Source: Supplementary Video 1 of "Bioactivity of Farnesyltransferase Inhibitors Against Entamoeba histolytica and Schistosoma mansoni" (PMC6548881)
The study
The authors expose cultures of the amoeba Entamoeba histolytica and the blood fluke Schistosoma mansoni to lonafarnib, tipifarnib and 125 tipifarnib analogs. Schistosome larvae and adults are scored by eye under the microscope for changes in shape, motility and density; for adults, attachment to the well surface and the state of the outer surface (tegument) are also scored.

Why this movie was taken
It is the solvent control for the adult worm screen. Adult S. mansoni (NMRI isolate), 42 days old and recovered from hamsters, were kept for 24 h in Basch medium with DMSO (0.1% in the adult assay) and no test compound, at 37°C in 5% CO2 in flat-bottom 24-well plates. Three male worms are in view. Single panel, transmitted light, colour camera on an inverted microscope; no stain or fluorescent marker is mentioned. The worms have an oral and a ventral sucker. Frame interval, magnification and scale are not given.

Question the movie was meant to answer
What do the shape, movement, appearance and contact with the well bottom of adult worms look like without a test compound?

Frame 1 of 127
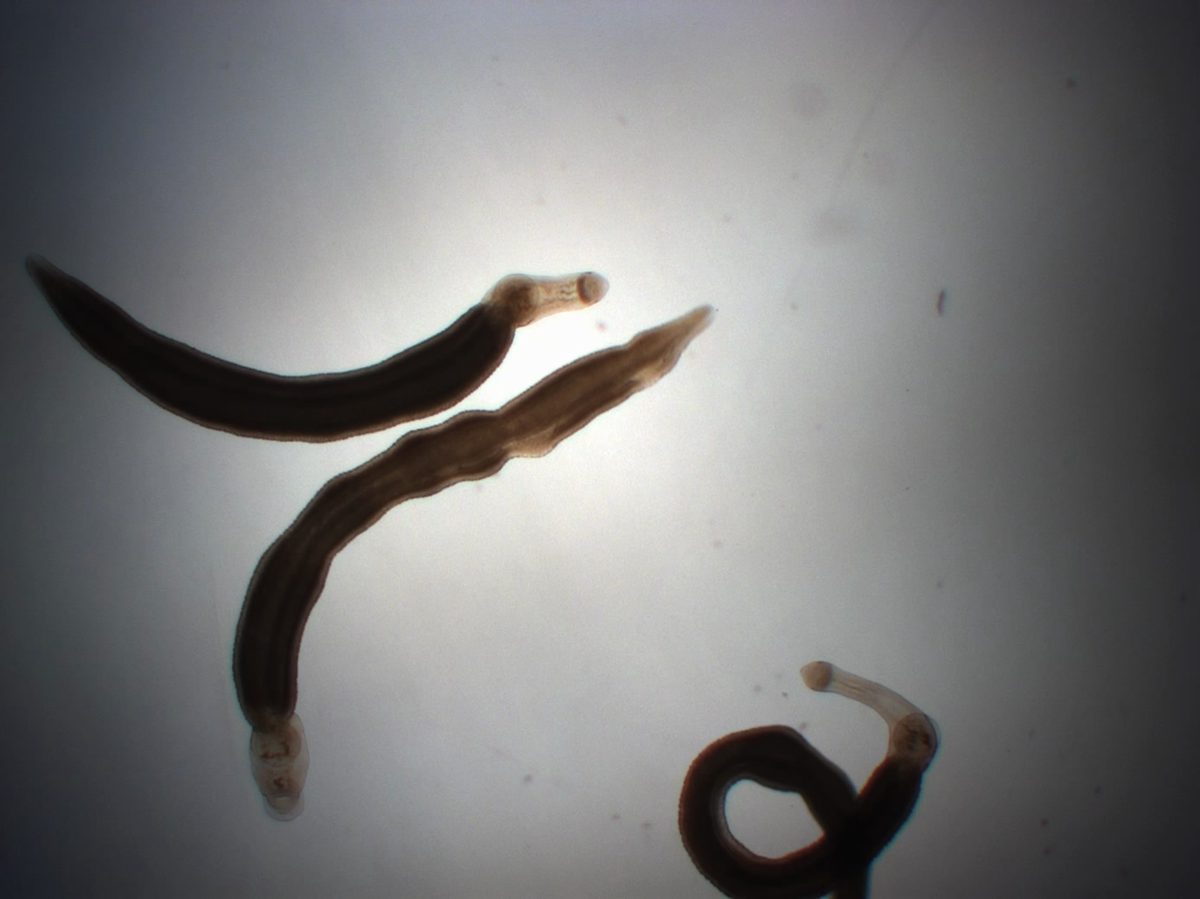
These are three adult male blood flukes, each built as a muscular tube beneath a living syncytial skin, the tegument. In flukes, circular, longitudinal and diagonal muscle fibres form the body wall [PMC4571110]; they squeeze a soft body packed with tissue rather than hollowed by a fluid cavity, so one set lengthens and thins the worm while another shortens it. In a host vein, the oral sucker (around the mouth) and the ventral sucker grip in turn as the forebody reaches and contracts. Behind the ventral sucker the male's flanks fold into the gynecophoral canal, which normally holds a female; none is visible here.

The screen asks whether farnesyltransferase inhibitors disturb shape, movement, adhesion or tegument, and these DMSO-treated worms set the baseline. Their muscles hold different states of contraction: two worms have narrow, extended forebodies tipped by the oral sucker, one of them with its trunk coiled, while the third has a short, broad forebody and a wavy, locally constricted trunk. That trunk transmits more light toward the tail, probably because the body is flatter and the canal more open there. The dark trunks reflect thick folded tissue, probably with blood pigment in the gut. The tegument outline looks continuous, with a finely beaded edge consistent with male tubercles and no obvious blebs. One frame cannot establish motility or sucker attachment.

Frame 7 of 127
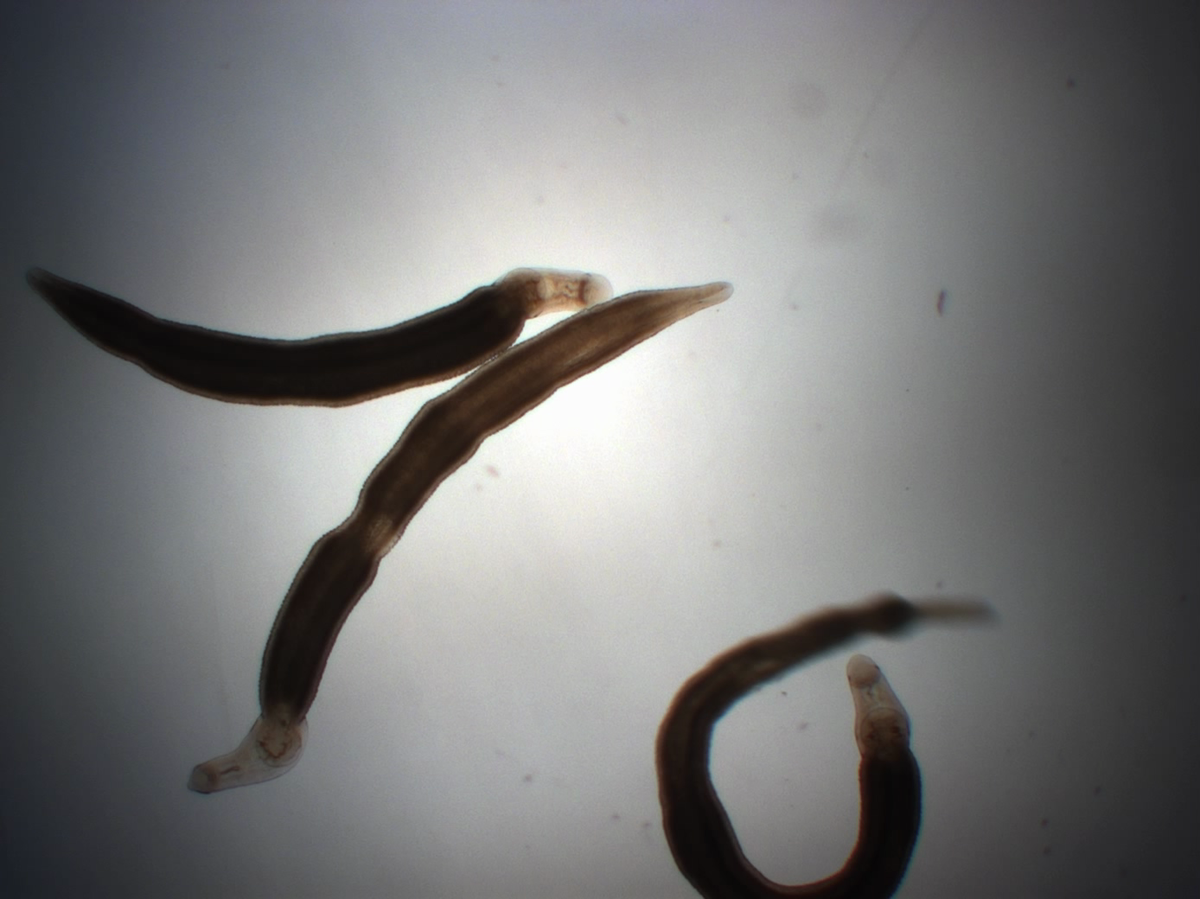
The worms are actively motile, with different muscle sets working in separate regions of each body. In the middle worm, circular fibres probably tighten around the mid-trunk: a shallow waist there deepens and drifts slightly tailward, while the constrictions nearer the tail travel off the tip and leave it smooth and tapered. This looks like peristalsis running from head to tail. The new waist turns pale, as expected if squeezing displaces dark gut contents, though thinner tissue would also pass more light.

The same worm narrows, lengthens and swings its forebody sideways while its ventral sucker region stays almost in place, which fits a sucker grip but does not prove one. The upper worm's forebody thickens as its trunk straightens.

The coiled worm retracts its long forebody, opens its loop and sweeps its tail across and past its head, fastest at the end. The blurred tail is moving quickly or lifted off the bottom, so that part at least is probably unattached.

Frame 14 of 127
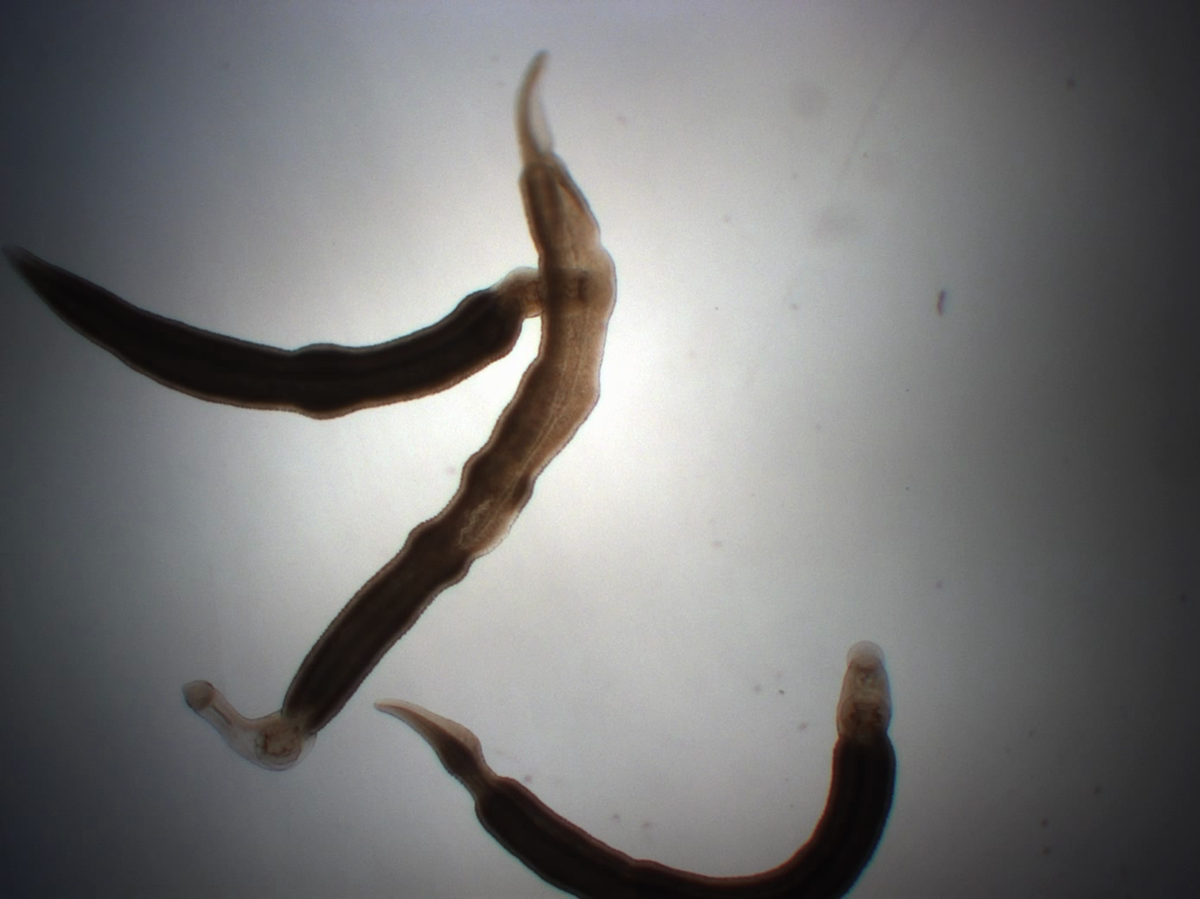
The two mobile worms pivot on their front ends while their hind bodies swing freely, which strengthens the case for sucker grip without proving it. The middle worm's ventral sucker region barely moves as its forebody swings round and its tail sweeps across the upper worm's forebody, which shows through as a dark band. Late in the interval its trunk also lengthens by roughly 15%, mostly in a thinning tail, as expected from circular squeezing. The lower worm's tail reverses, fast at first and then slowing as its loop opens, probably through longitudinal muscle relaxing on the inner side and shortening on the outer. Its forebody thrusts out thin and retracts within the interval, like a searching movement.

In the middle worm the pale zone spreads tailward and now lies behind a waist, in wider trunk. Squeezing at the waist alone therefore no longer explains it; flattening tissue, unfolding flanks or displaced gut contents could. The translucent hind body with its lengthwise lines fits a partly opened canal.

The upper worm lengthens slightly and forms a local mid-trunk bulge. Outlines stay continuous, without obvious blebs.

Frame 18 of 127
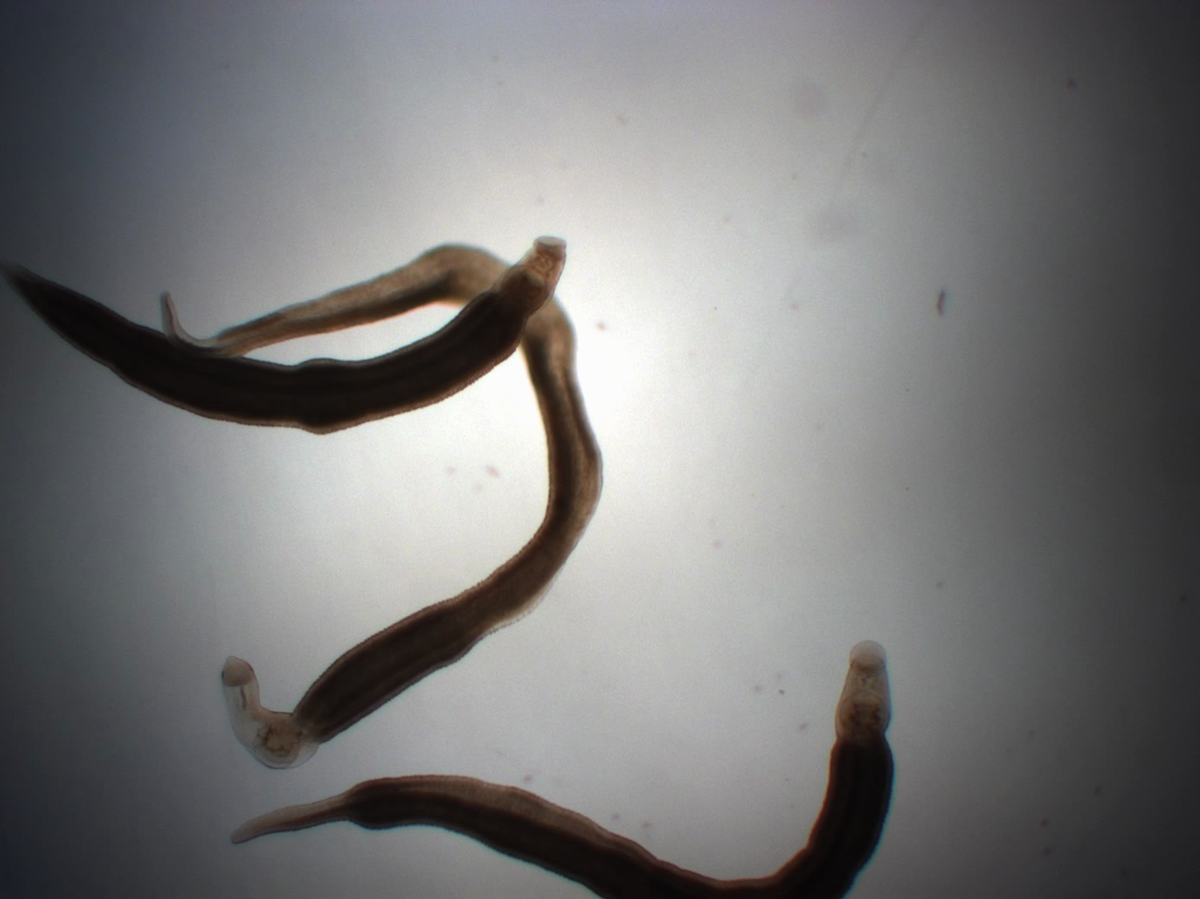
The middle worm throws its hind body into a sharp bend while its ventral sucker region stays put. The hook starts near the tail tip, then the whole hind body folds across the upper worm, fastest mid-interval, until its tail meets that worm's trunk. Longitudinal muscle on the inner side probably drives this, though the bend forms where the two worms cross, so contact may help set its position.

Meanwhile its trunk narrows, loses its waist and bulges, and lengthens by roughly a quarter, as expected if circular fibres contract along much of the body. The narrowed hind trunk also darkens, which favours flanks folding inward, or the body rolling sideways, over simple gut squeezing as the cause of the earlier paleness.

The upper worm's forebody extends beyond the crossing and turns outward, actively or pushed; its mid-trunk bulge stays put, so it is not a travelling wave. The lower worm's loop keeps opening steadily from a fixed front end as its thin tail sweeps past the middle worm's head.

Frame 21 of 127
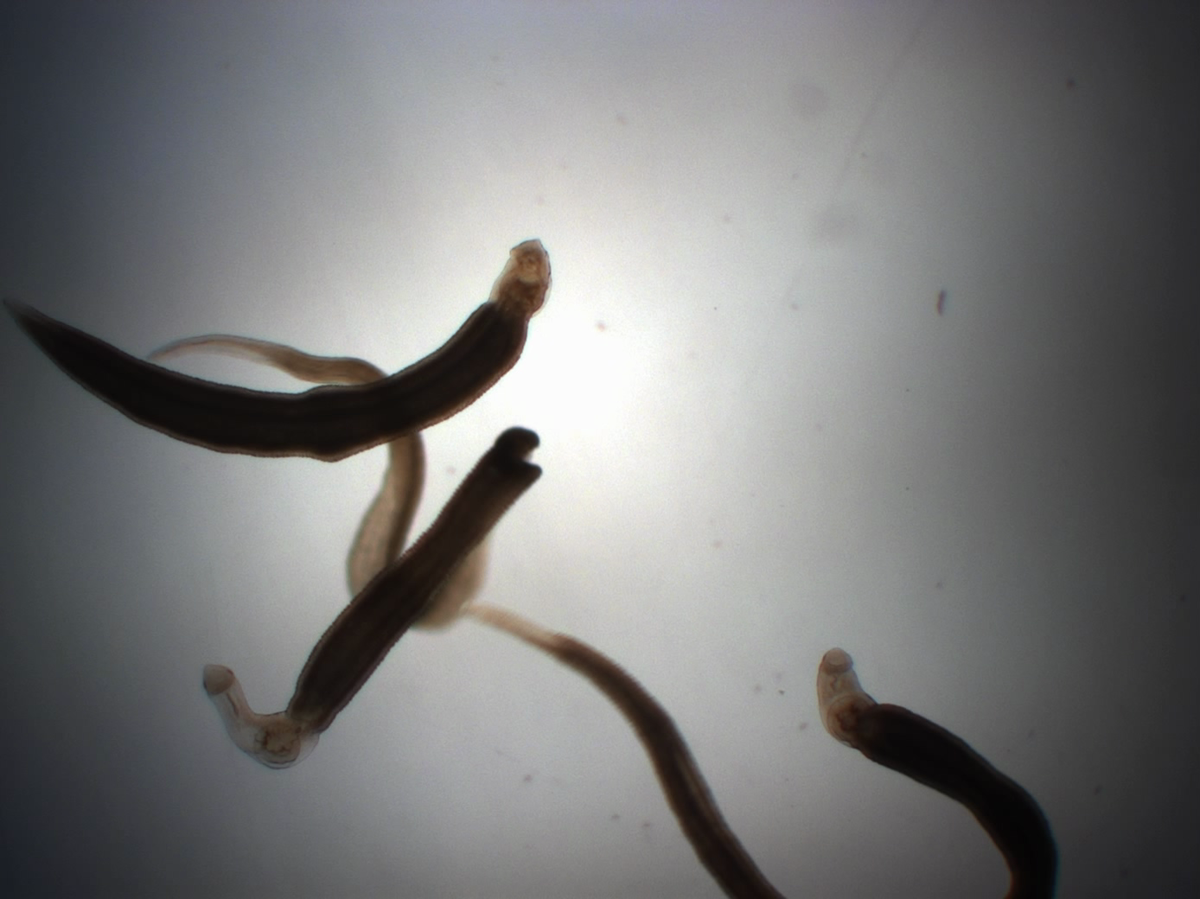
The middle worm folds its body double at mid-trunk while its ventral sucker region again stays in place, further supporting anchorage there. A gentle curve tightens into a hairpin, and the hind body passes across the front trunk, out of focus and so probably lifted off the bottom. This fold forms headward of the crossing with the upper worm, so contact there cannot directly set its position; longitudinal muscle shortening on the inner side is a better candidate. At the hairpin, two dark lips flank a notch, probably the infolded flanks of the gynecophoral canal seen nearly end-on. The broad, pale hind loop fits flanks opening out. Even so sharply bent, the visible tegument keeps its beaded edge without an obvious tear.

The lower worm's tail accelerates past its neighbour's head and reaches the new loop, while its front end turns but moves little. The upper worm's trunk shifts sideways around a nearly fixed forebody, under its own muscle or dragged by its neighbour.

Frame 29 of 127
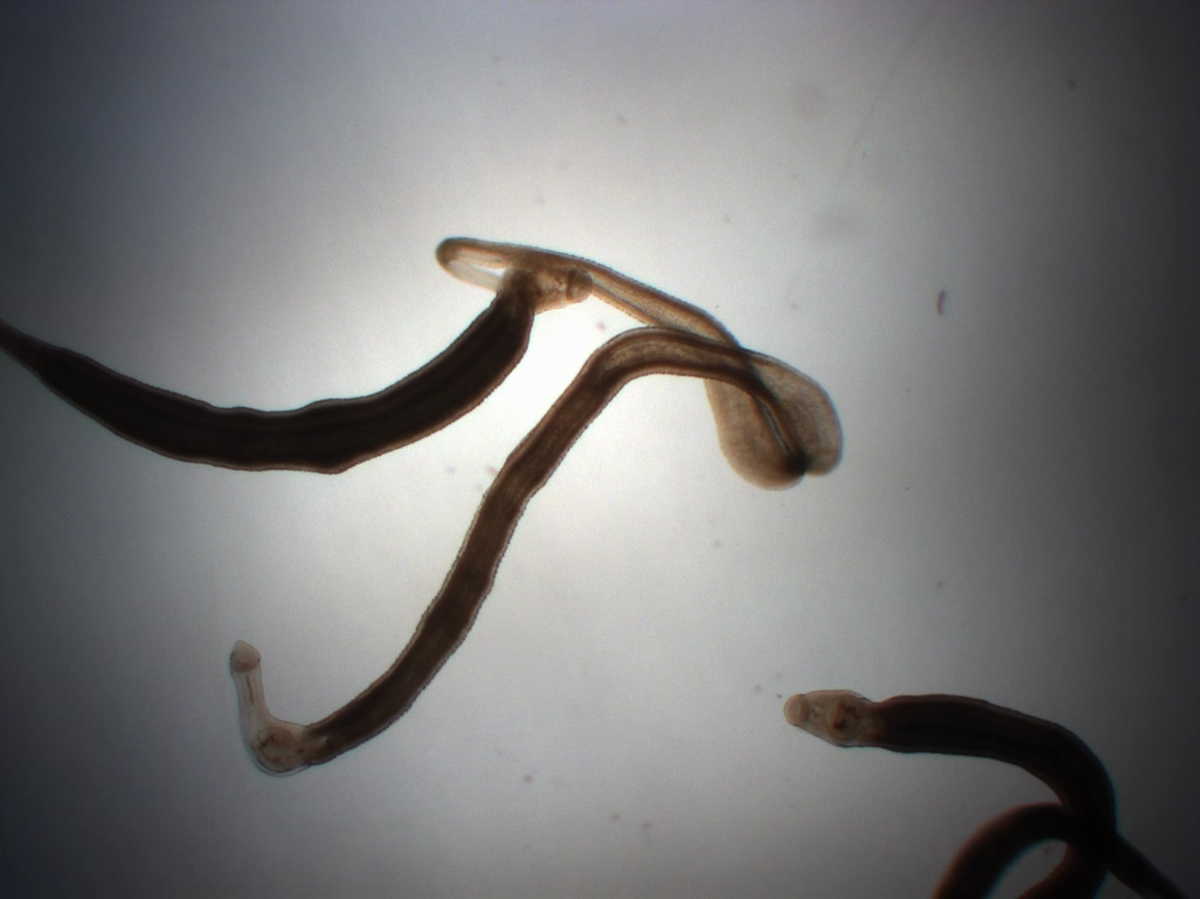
The middle worm replaces its mid-trunk hairpin with a long reach, probably by relaxing the shortened inner muscle and squeezing with circular fibres. The fold opens first; then a shoulder between thin and thick trunk moves headward until nearly the whole front trunk is slender and paler, about a third longer. Here the narrowing runs opposite to the earlier head-to-tail waist, so these waves need not have one fixed direction. Its ventral sucker region again barely moves, so the extension carries the hind body outward.

The two dark lips vanish as the hairpin opens, consistent with canal flanks buckled by the bend. A second bend tightens farther back, dark on its inner side and broad and pale outside, and late on pinches into a small dark notch of its own, while the tail hooks across the upper worm's head. That worm's forebody turns sideways, actively or pushed.

The lower worm's tail sweeps rapidly past its own head and across its trunk, closing a loop again; its head then swings and its trunk shifts.

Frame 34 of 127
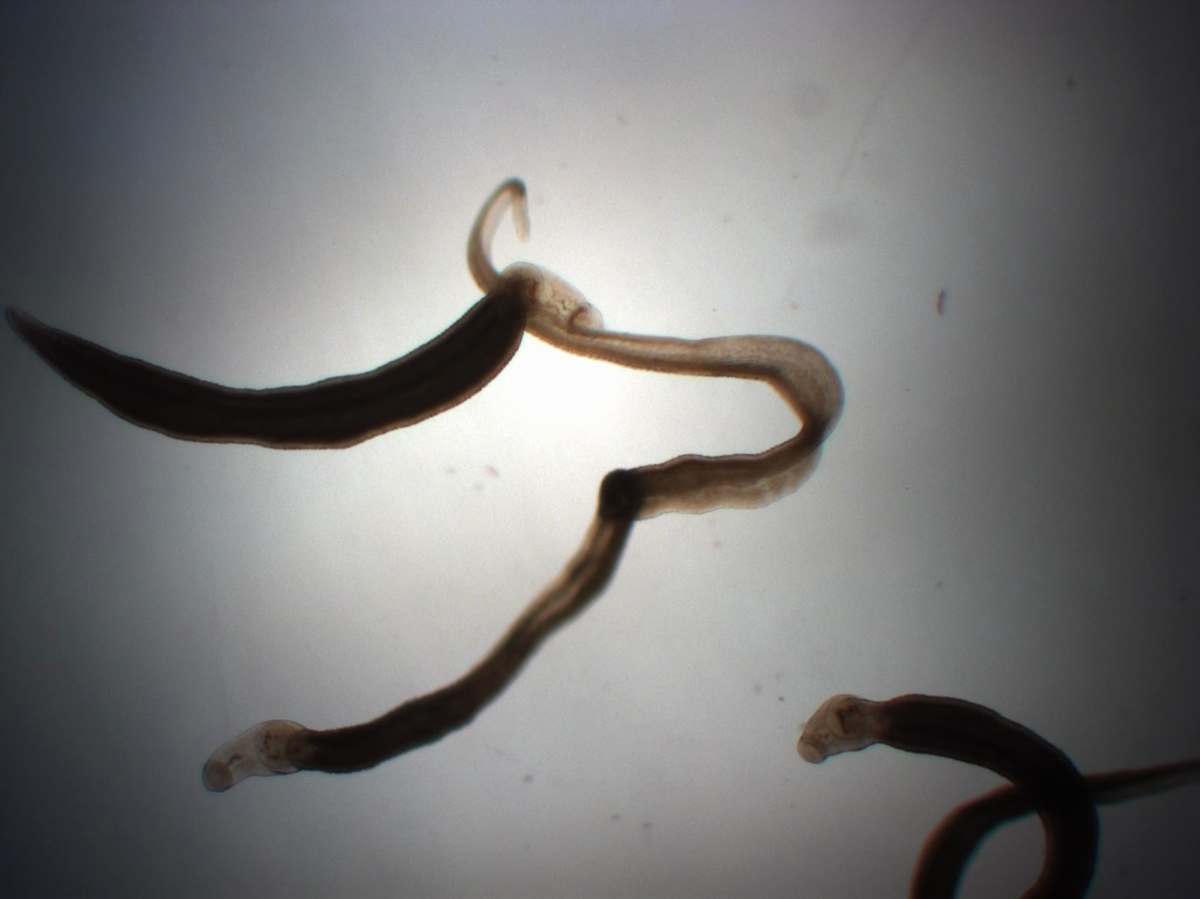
The middle worm's long reach collapses into a sharp kink in the trunk, which looks more like a local twist or buckle than a smooth hairpin. A rounded bend tightens progressively and ends as a dense knot, probably tissue folded over itself along the light path. The trunk shows a pale central groove ahead of the knot and a broad, pale, ruffled flank behind it, so the body has probably rotated there, perhaps through diagonal fibres.

Farther back, the tight bend sharpens into a notch with two dark points, then loses it as the bend opens. Its appearance at a site behind the first hairpin supports canal flanks buckling wherever the body folds tightly.

The forebody swings around a nearly stationary ventral sucker region, then shortens, probably through longitudinal muscle. The upper worm also shortens at the end, drawing its tail tip into view and smoothing its outline. The lower worm's tail swings back unevenly across its own trunk, moving again at the end, while its head turns.

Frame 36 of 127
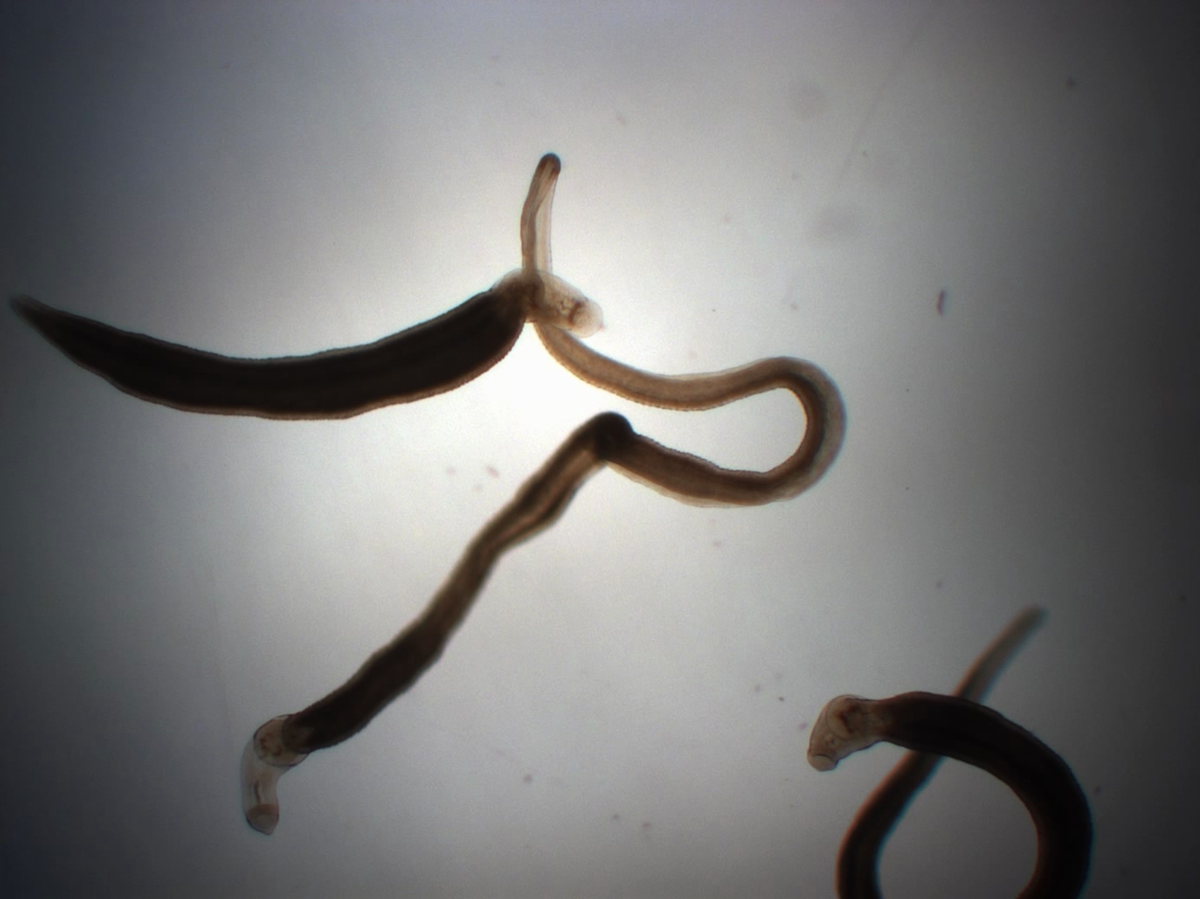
The middle worm holds its kink on the same stretch of trunk while the rest of its body reshapes, so this kink is not a travelling wave. The dense knot stays at about the same distance behind the ventral sucker and is carried sideways as the front trunk straightens and pivots, with the sucker region again nearly still. A pale groove between two darker bands still runs up to the knot, as expected for the canal cleft between its flanks, so a twist there remains plausible.

Behind the knot, the broad, ruffled flank disappears early as the angular bend becomes a smooth, narrower curve. The flank probably folds inward, or the body rolls back. The tail unhooks first, then changes little. The forebody swings progressively and lengthens slightly, like a probing movement.

The lower worm's tail withdraws toward its trunk, faster in the second half, enlarging its loop while its front end hardly moves. The upper worm's trunk shifts sideways without obvious shortening.

